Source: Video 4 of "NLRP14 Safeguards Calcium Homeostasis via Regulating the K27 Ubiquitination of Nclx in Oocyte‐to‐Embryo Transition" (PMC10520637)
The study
The authors made Nlrp14 knockout mice with CRISPR/Cas9 and examine the oocytes and embryos of knockout females, including their development, mitochondria and calcium.

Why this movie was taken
It records cytoplasmic calcium during parthenogenetic activation, i.e. activation without sperm; a companion movie shows control oocytes. Metaphase-II oocytes from Nlrp14 knockout females are activated in calcium-free CZB medium with 10 mM SrCl2. Green is a calcium dye, Fluo-4 AM according to the results text (the methods list Fluo-4 AM or Fluo-8 AM), brighter when calcium is higher. One panel shows eight oocytes in a time-lapse confocal recording. The printed clock runs from about 2 min 47 s to 2 h 21 min, roughly one frame every half minute; its zero relative to strontium addition is not stated. No scale bar. Genotype is taken from the supplement list, not from a label in the frames.

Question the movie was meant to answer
How does cytoplasmic calcium behave over time in oocytes lacking NLRP14 during artificial activation?

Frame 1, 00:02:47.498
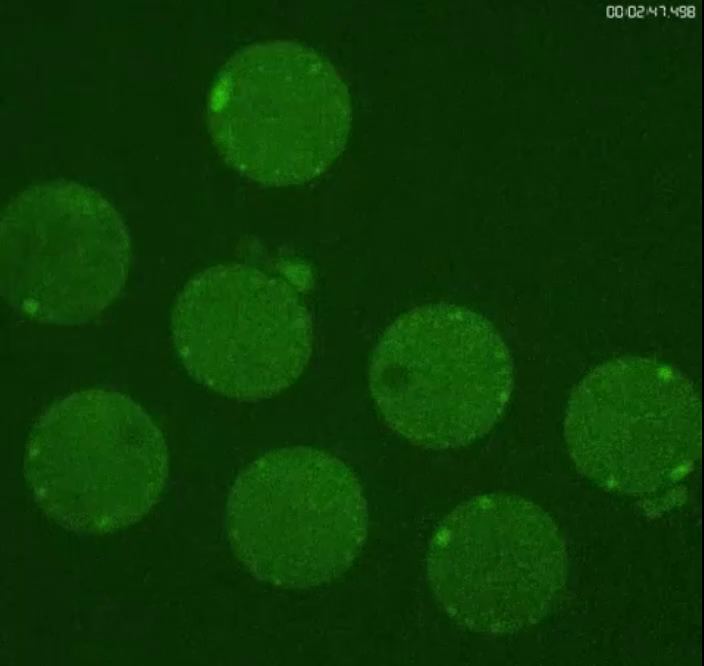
These are mouse eggs arrested at metaphase II, waiting for the calcium signal that sperm would normally deliver. Sperm PLCζ generates IP3, which opens IP3 receptors on the endoplasmic reticulum (ER). Repeated release and reuptake then produce oscillations that, through CaMKII, destroy EMI2, free the APC/C and end the arrest. Strontium bypasses the sperm: in other work it enters through plasma-membrane channels, notably TRPV3, and promotes repetitive release through IP3 receptors (PMC7846092). With no added external calcium, spiking here should depend largely on strontium entry, stored calcium, and SERCA pumps fuelled mainly by mitochondrial ATP. The experiment asks whether eggs lacking maternal NLRP14 can run this cycle.

At this moment none of the eight eggs appears to be in a large calcium transient: the dye signal is low and fairly even through each cytoplasm. Small differences between eggs may reflect dye loading as much as calcium, and one frame cannot establish a baseline. Bright patches at the cortex of several eggs are probably dye trapped in organelles or membrane-bound compartments, or overlapping polar bodies, rather than local release. Small bodies beside two eggs could be polar bodies or fragments. Two eggs have a round dye-poor region near the edge, one clear and one faint, possibly a vacuole or the spindle area; their identity is unresolved.

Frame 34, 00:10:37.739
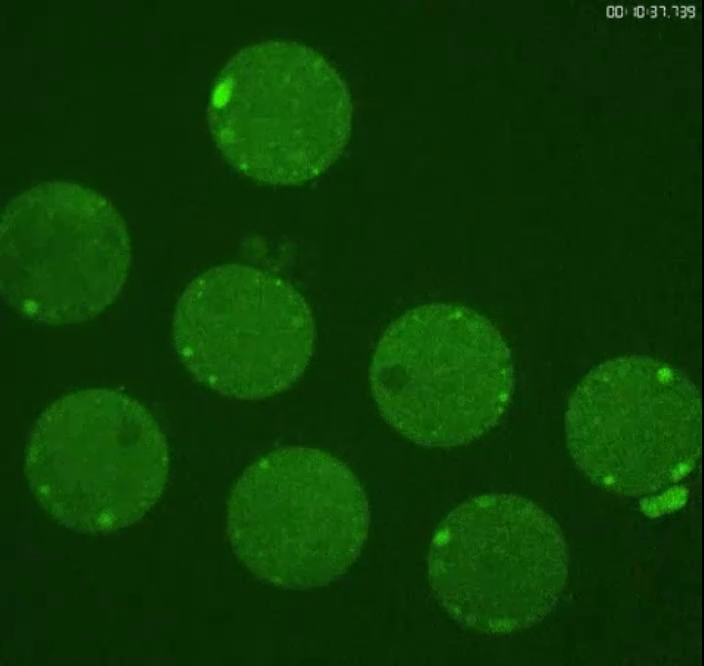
None of the eight eggs shows a large, cell-wide calcium rise at the sampled times. Either strontium has not yet been added, or it has not yet produced an evident release-and-reuptake cycle, though a brief transient could fall between samples. The cytoplasms brighten only slightly and gradually. Fluo dyes also respond to strontium, so this may reflect its entry, a small calcium leak, or continuing dye de-esterification. Cortical spots become clearer but stay in place without launching a wave, which fits dye-filled compartments better than local calcium release.

The clearest changes are in the small bodies outside the eggs. One beside the central egg brightens until 6:41 and is gone by 7:15, about half a minute later, while the egg's indented edge there rounds out. So sudden a loss suggests that this polar body or fragment lost ion control, then ruptured and released its dye, although detachment or movement out of focus is possible. The pair beside another egg brightens by 10:38 while that egg barely changes, so their ion levels appear to be controlled separately from the egg's.

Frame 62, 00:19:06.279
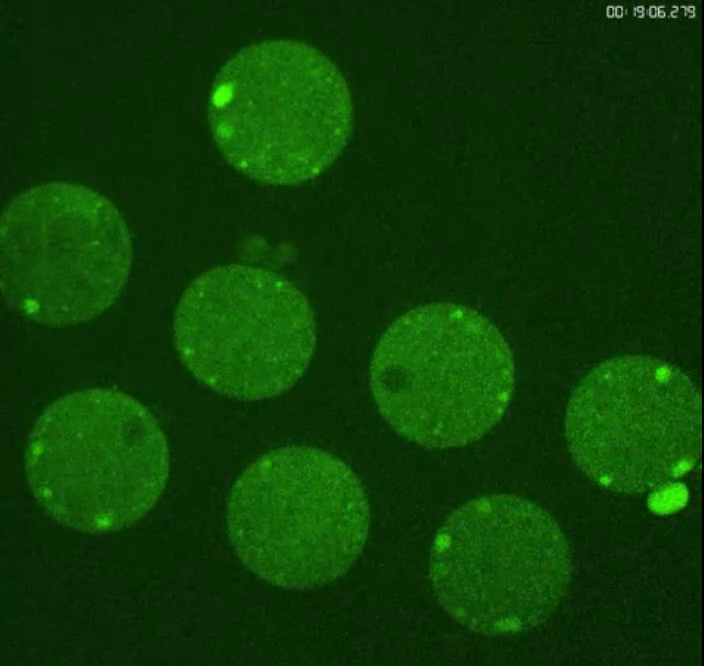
The eggs remain in a quiet calcium state: none shows a cell-wide transient, and their cytoplasm brightens only slightly. In other work, mouse eggs usually begin to respond within about ten minutes of entering strontium, and the first rise is long lasting (PMC7846092), so eight eggs all spiking unseen between samples is becoming less likely. Either strontium has not yet been added, or the release cycle has not reached threshold, because of limited strontium entry, poorly filled ER stores or insensitive IP3 receptors. In the companion control movie, which carries a closely matching clock, the eggs are equally quiet from 15:11 to 19:06. The present quiet is therefore not evidence of a defect from losing NLRP14.

The paired body beside one egg loses its waist by about 12:20, rounds into a single oval and keeps brightening, while that egg stays dim. This is probably a two-lobed polar body or two fragments swelling or fusing as ion control fails, though rotation could also hide the waist. It again behaves independently of the egg. Both dye-poor regions persist, with no calcium rise around them.

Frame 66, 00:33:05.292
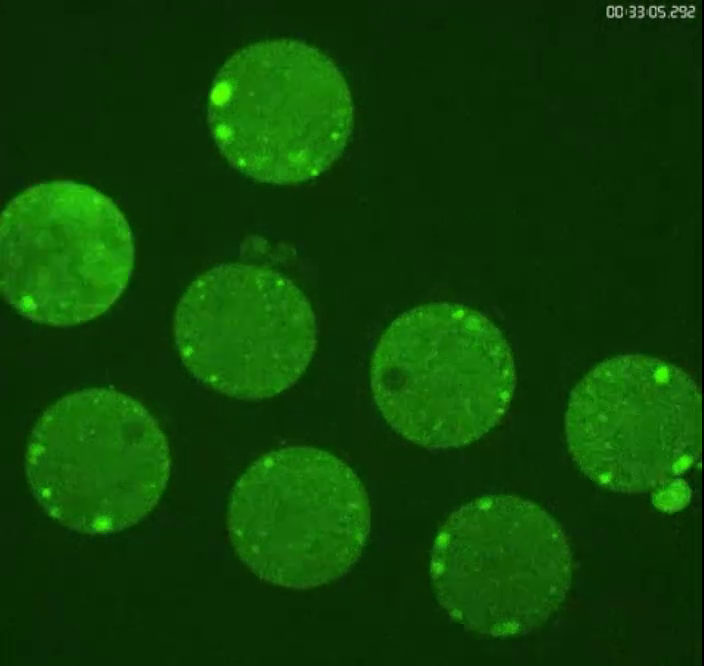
One egg, the one beside the central egg that has been among the dimmest, now raises its calcium across the whole cytoplasm, the first cell-wide rise recorded here. It is still quiet at 30:48 and bright by 33:05, so the rise took at most about two and a quarter minutes. That fits regenerative release through IP3 receptors better than slow strontium accumulation, though strontium may add to the dye signal. Its brighter upper and lateral cytoplasm was already brighter at rest, so the patchiness probably reflects uneven dye or organelles rather than a wave front.

The recording skips from 19:06 to 30:48, so earlier spikes could have been missed. All eight resting signals step up modestly across that gap, perhaps because strontium arrived then. The other seven eggs hold steady from 30:48. In the control movie, whose clock and gaps match within about two seconds, four of six eggs are already raised at 30:49 and largely back down by 33:06. These eggs therefore probably start later.

The fragment beside another egg, bright at 30:48, dims by 33:05, probably leaking dye or losing calcium, while that egg stays unchanged.

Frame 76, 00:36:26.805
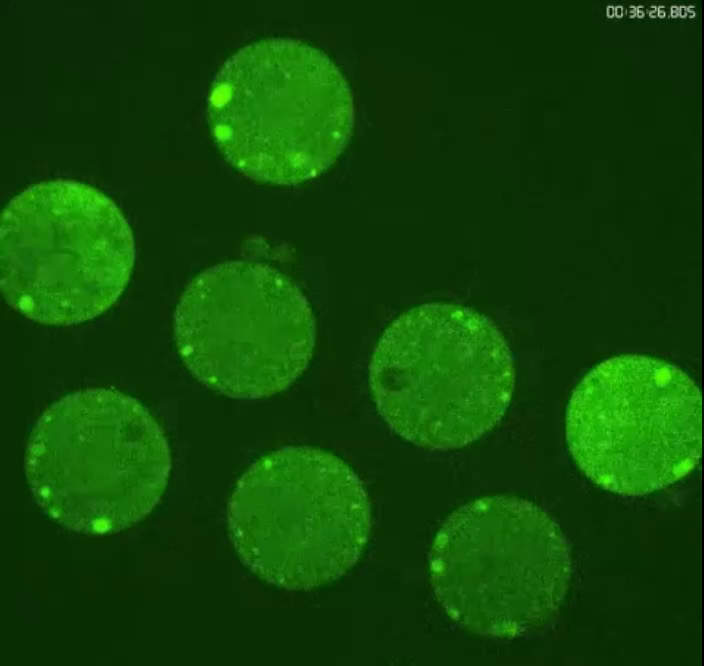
A second egg, the one with the fragment beside it, now raises calcium throughout its cytoplasm. It brightens slightly by 34:45, climbs steeply from 35:19 to 35:53 and is brightest at 36:26. This accelerating rise suggests that strontium and early release sensitise IP3 receptors until release feeds on itself. The whole cytoplasm brightens together, though a wave crossing within seconds would be missed at this sampling. The cortical spots barely change, supporting dye in compartments separate from the cytosol.

The first responder stays bright for over three minutes. Long first transients are normal with strontium in other work, so this does not yet show poor calcium clearance. The other six remain quiet.

The fragment abruptly loses its dye between 33:05 and 33:38, leaving a faint ghost, so its membrane probably ruptured. The egg's rise begins about a minute later; a link is possible, but coincidence is equally plausible, and the egg retains its dye and smooth outline.

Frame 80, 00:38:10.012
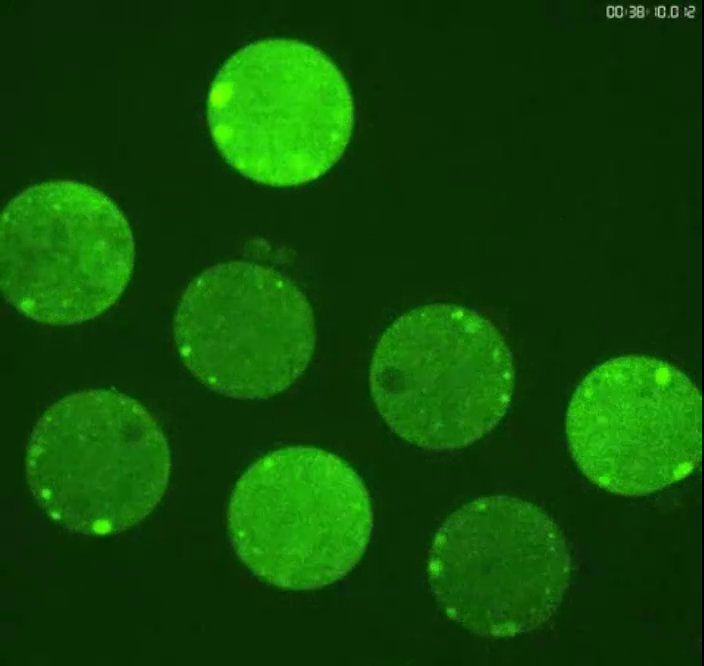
Two more eggs release calcium throughout their cytoplasm, so four of the eight have now responded within about five to seven minutes. The uppermost egg goes from quiet at 36:26 to near peak by 37:02, is brightest at 37:36 and dips slightly by 38:10. The egg below the central one stays quiet until 37:36 and is bright by 38:10. Neither shows the slower ramp of the second responder, as expected if IP3 receptors switch abruptly into self-amplifying release at threshold. This clustering tempers my "unsynchronised" reading: shared strontium exposure probably brings many eggs toward threshold together, with differences in stores or receptor sensitivity setting the order.

The first responder does not come down. Five minutes after its rise it is as bright as at 33:05, in its middle as well as near the cortex, so release and entry still match removal. In the control movie at matching times, recorded rises fall back within about one to three minutes. This plateau therefore looks prolonged, although first rises lasting many minutes are known in normal mouse eggs in strontium (PMC7846092). The other four eggs remain quiet.

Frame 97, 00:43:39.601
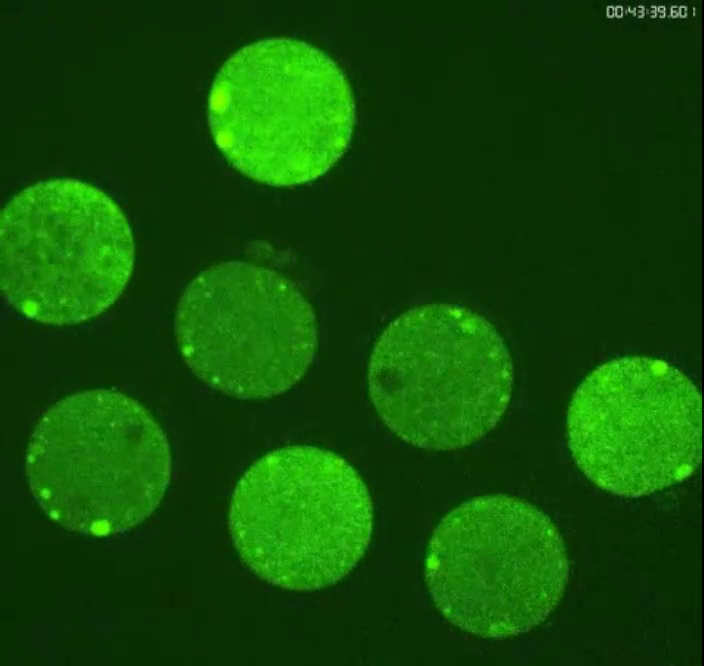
A fifth egg, the dim one lowest in the group, now releases calcium throughout its cytoplasm. It is still dark at 40:54 and clearly brighter by 41:27, then holds that level. Such a step within about half a minute suggests that IP3 receptors crossed their release threshold. It only reaches the brightness of its quiet neighbours, so absolute signal cannot be compared between eggs; dye loading probably differs.

The four earlier responders stay elevated, with no full return to rest and no clear second spike. The first responder has been up for over ten minutes and is creeping higher rather than recovering. Calcium entry and release therefore match or slightly exceed removal. Control eggs on the matching clock behave differently: all six have already risen by 36:28, and the complete rises recorded there last only about one to three and a half minutes. Weak SERCA or plasma-membrane pumping, reduced mitochondrial uptake, or strontium accumulating and binding the dye could all explain the plateaus here. In other work, eggs low in ATP also often fail to recover after a calcium rise (PMC7846092).

Three eggs remain quiet, including both with dye-poor regions.

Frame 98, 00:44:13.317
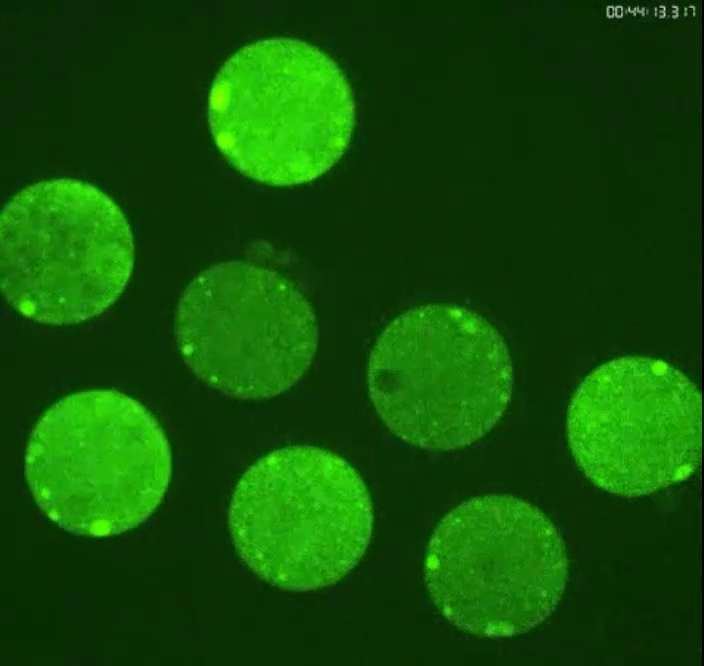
A sixth egg, one of the two with a dye-poor region, now raises calcium throughout its cytoplasm. It is still dim at 43:39 and bright from edge to edge at 44:13, so the whole rise fits within about 34 seconds with no visible ramp. Strontium entry alone would probably raise the signal more gradually; this jump fits IP3 receptors crossing threshold and calcium feeding back on further ER release. Any wave crossing the egg was too quick to catch.

Its dye-poor region is no longer distinguishable, although the cortical spots hold their positions, so the egg has not obviously rotated. Calcium-bound dye may have entered or surrounded the region, or the structure may have left focus; a sealed, dye-excluding vacuole remaining in focus now seems less likely.

The five earlier responders remain elevated. Only the central egg and the other egg with a dye-poor region are still quiet, so the response threshold clearly varies between eggs.

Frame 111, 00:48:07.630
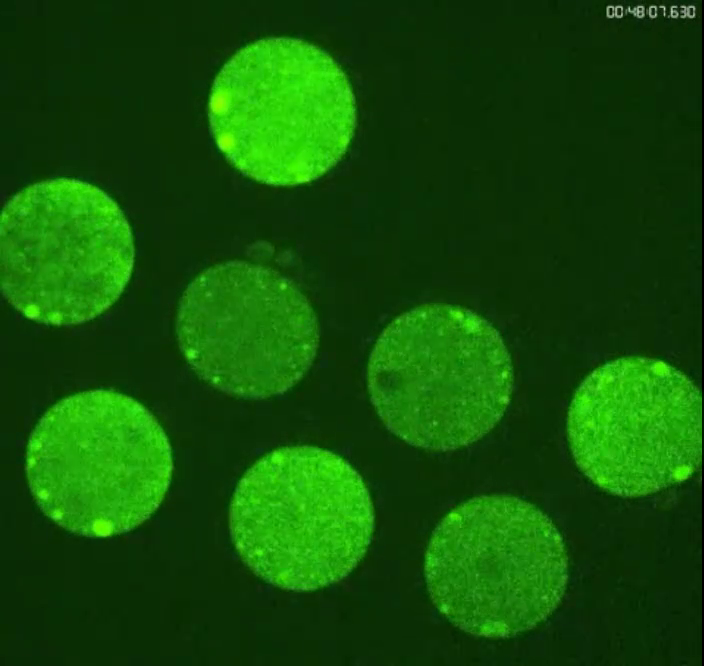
The sixth responder passes its peak within about a minute and then settles on a lower but still raised level, much as the uppermost egg did. This suggests that the fast burst of release through IP3 receptors ends, through receptor inactivation or partial ER depletion, while pumping brings the signal only part of the way back. As the egg dims slightly, its dye-poor region faintly reappears near the cortex. It was therefore probably hidden by the bright surrounding signal, so I was wrong to count its disappearance against a dye-excluding vacuole.

The other five responders stay elevated, with no clear return to rest or second spike. The first has now been up for about fifteen minutes. Without a fall there can be no repeated cycle, whether the cause is weak clearance or continuing strontium entry.

In the lowest egg one cortical spot vanishes and another appears farther along the edge, probably compartments shifting or slight rotation rather than local release. The central egg and the other egg with a dye-poor region remain quiet.

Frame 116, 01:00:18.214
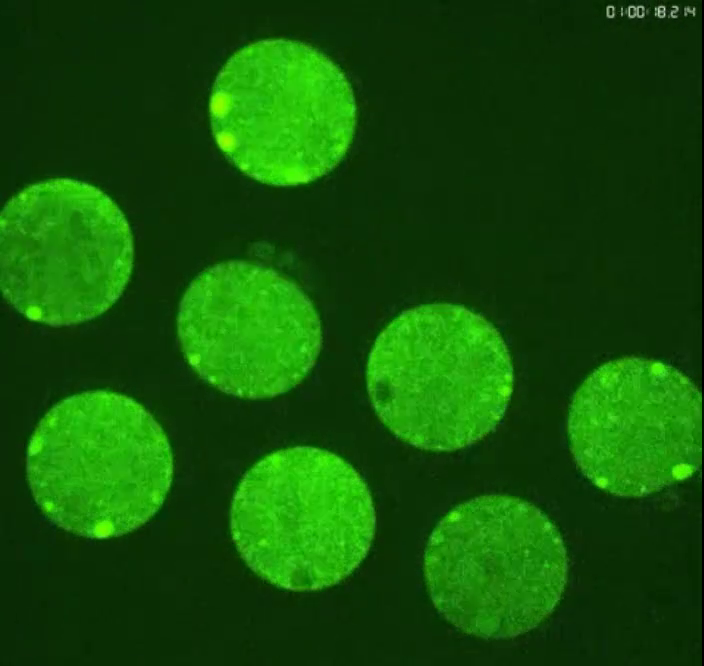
The last two quiet eggs now raise calcium, so all eight can reach release threshold without NLRP14. The remaining egg with a dye-poor region brightens throughout between 48:07 and 48:41, an abrupt rise suggesting self-amplifying release through IP3 receptors. The central egg is still dim at 48:41 and moderately bright at 1:00:18, but the clock jumps across that interval, so its onset, peak and any completed spikes are unseen.

By 1:00:18 the seventh responder has fallen below its early brightness, and the first two responders are dimmer too, consistent with calcium removal or declining release. The signals remain above rest in most eggs, but the gap prevents me from calling this one unbroken plateau.

The seventh egg's dye-poor region stays visible during the rise and later lies nearer the cortex, smaller and sharper. A similar region is newly visible in the egg below the central one, while the sixth responder's is no longer clear. Vacuoles or spindle-associated areas moving through focus are possible; meiotic resumption is not shown.

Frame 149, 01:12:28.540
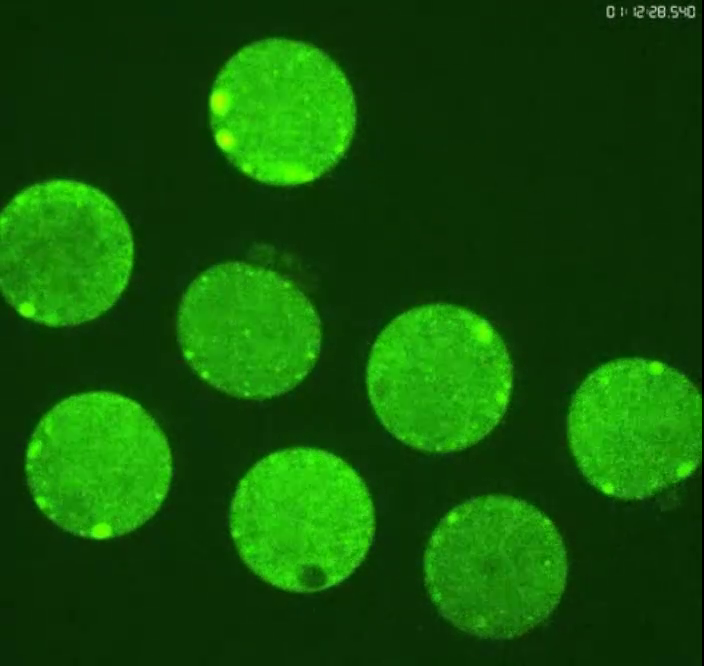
The first responder now releases calcium a second time, more weakly, so at least one egg without NLRP14 can renew its signal. Its cytoplasm is dim at 1:03:01, creeps upward by 1:05:47, then steps up within 33 seconds by 1:06:20. It holds there for about four minutes and drops back in another half-minute step by 1:10:45. A slow creep followed by a jump fits IP3 receptors being sensitised until they open together; the sharp fall suggests that they close together and pumping takes over. Its neighbours do not follow, which argues against a change in illumination. SERCA had probably refilled the ER enough for partial release, though a fresh pulse of strontium entry could look similar. Spikes may also have passed unseen in the earlier gap.

The central egg does the opposite: it dims by about 1:02:30 and stays lower, so removal has outpaced entry and release. The other eggs stay near their previous level, without sharp spikes.

The dye-poor region in the egg below the central one becomes larger, darker and round, while the seventh responder's fades. A vacuole entering or leaving focus is the simplest reading; a forming pronucleus cannot be identified without a DNA label.

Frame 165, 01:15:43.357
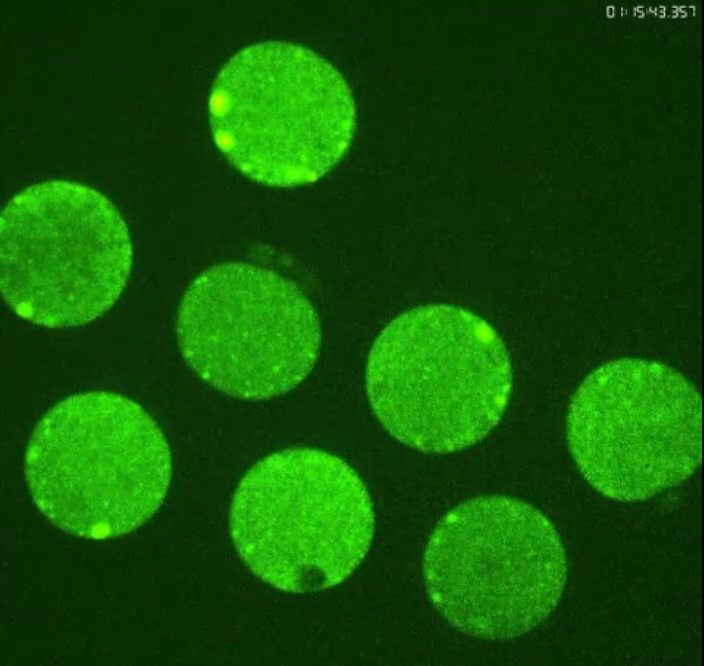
The eggs make no new cell-wide calcium release over these three minutes or so. Calcium entry, release and removal therefore seem close to balance in each egg, at levels that cannot be compared between eggs. The first responder, after its weak second rise, stays partly lowered and dimmest in the middle, without another upswing. The central egg keeps its reduced level, and the others hold theirs. Continued strontium entry with slow pumping, or IP3 receptors still recovering, could explain the pause, but three minutes is also short enough to be a normal interval between spikes.

The clearest change is in the second responder, whose bright cortical spots fade by about 1:14 while its cytoplasm barely changes. The compartments have probably left focus or lost trapped dye; a large release of their calcium into the cytosol is not evident. The egg below the central one retains its dye-poor region, so this is not a passing calcium dip, but its identity remains unresolved.

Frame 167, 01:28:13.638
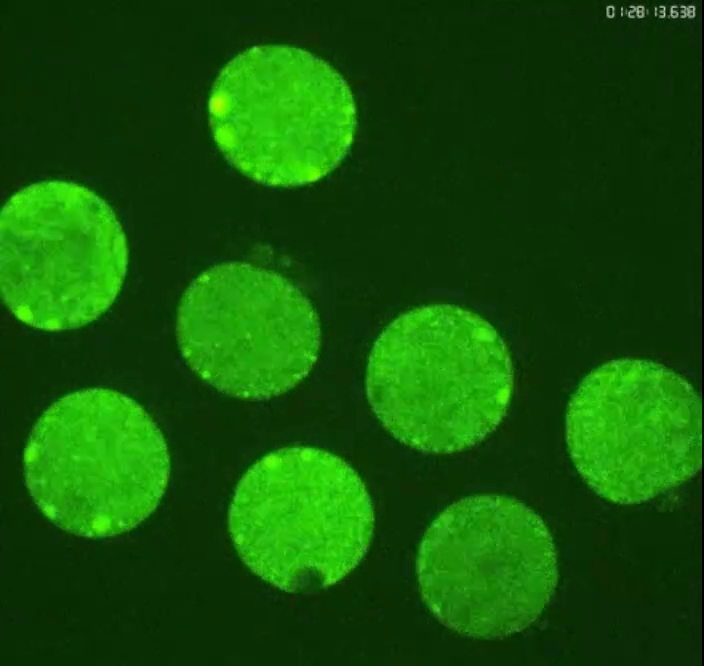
The first responder has raised its calcium again. Its cytoplasm is brighter at 1:28:13 than at 1:15:43, most clearly toward the cortex, while the middle stays dimmest. The lack of a matching rise across its neighbours argues against brighter illumination. After the weak second rise, renewed release through IP3 receptors from refilled ER stores is plausible, but the clock jumps twelve and a half minutes, so slow strontium or calcium accumulation fits equally well, and any complete spikes are unseen.

The other seven eggs are near their earlier levels, with the central and lowest eggs still dim. This could mean slow, steady ion handling or an unrecorded rise and fall.

In the egg below the central one, the dye-poor region now meets the cell edge as a notch. That makes a dye-poor body pressing in from outside, perhaps a degenerated polar body, as plausible as my earlier vacuole. No clear second polar body is visible in this plane, so meiotic exit remains unshown.

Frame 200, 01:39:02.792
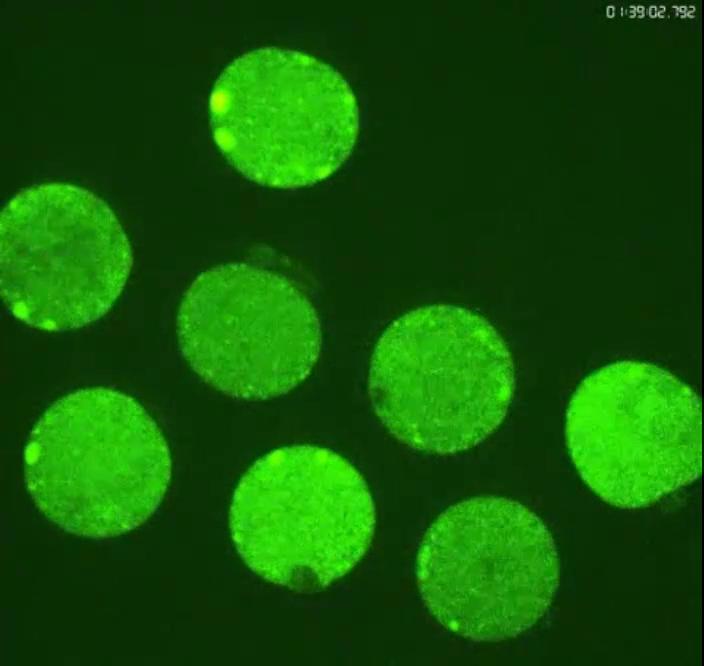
Three eggs renew their calcium signal within about three minutes. The lowest egg, long the dimmest, steps up throughout by 1:36:15, the egg below the central one by 1:37:23, and the second responder, the egg with the ruptured fragment, more strongly by 1:39:02. Each rise fits within about 35 seconds. That speed favours IP3 receptors releasing calcium from ER stores refilled by SERCA over slow strontium build-up. The first two rises are modest, probably weaker release. In the second responder the side facing the neighbouring eggs is brightest, but it was already brighter before the rise, so uneven dye, organelles or focus explain it better than a passing wave. The dye-poor notch below the central egg persists.

The first responder drops by 1:31:38 and stays low. Its last increase was therefore reversible, which counts against the steady accumulation I considered equally likely.

The uppermost and central eggs, the egg with the single large cortical spot and the seventh responder change little. The three rises are close in time but not simultaneous, so shared strontium exposure with separate thresholds in each egg remains the simplest account.

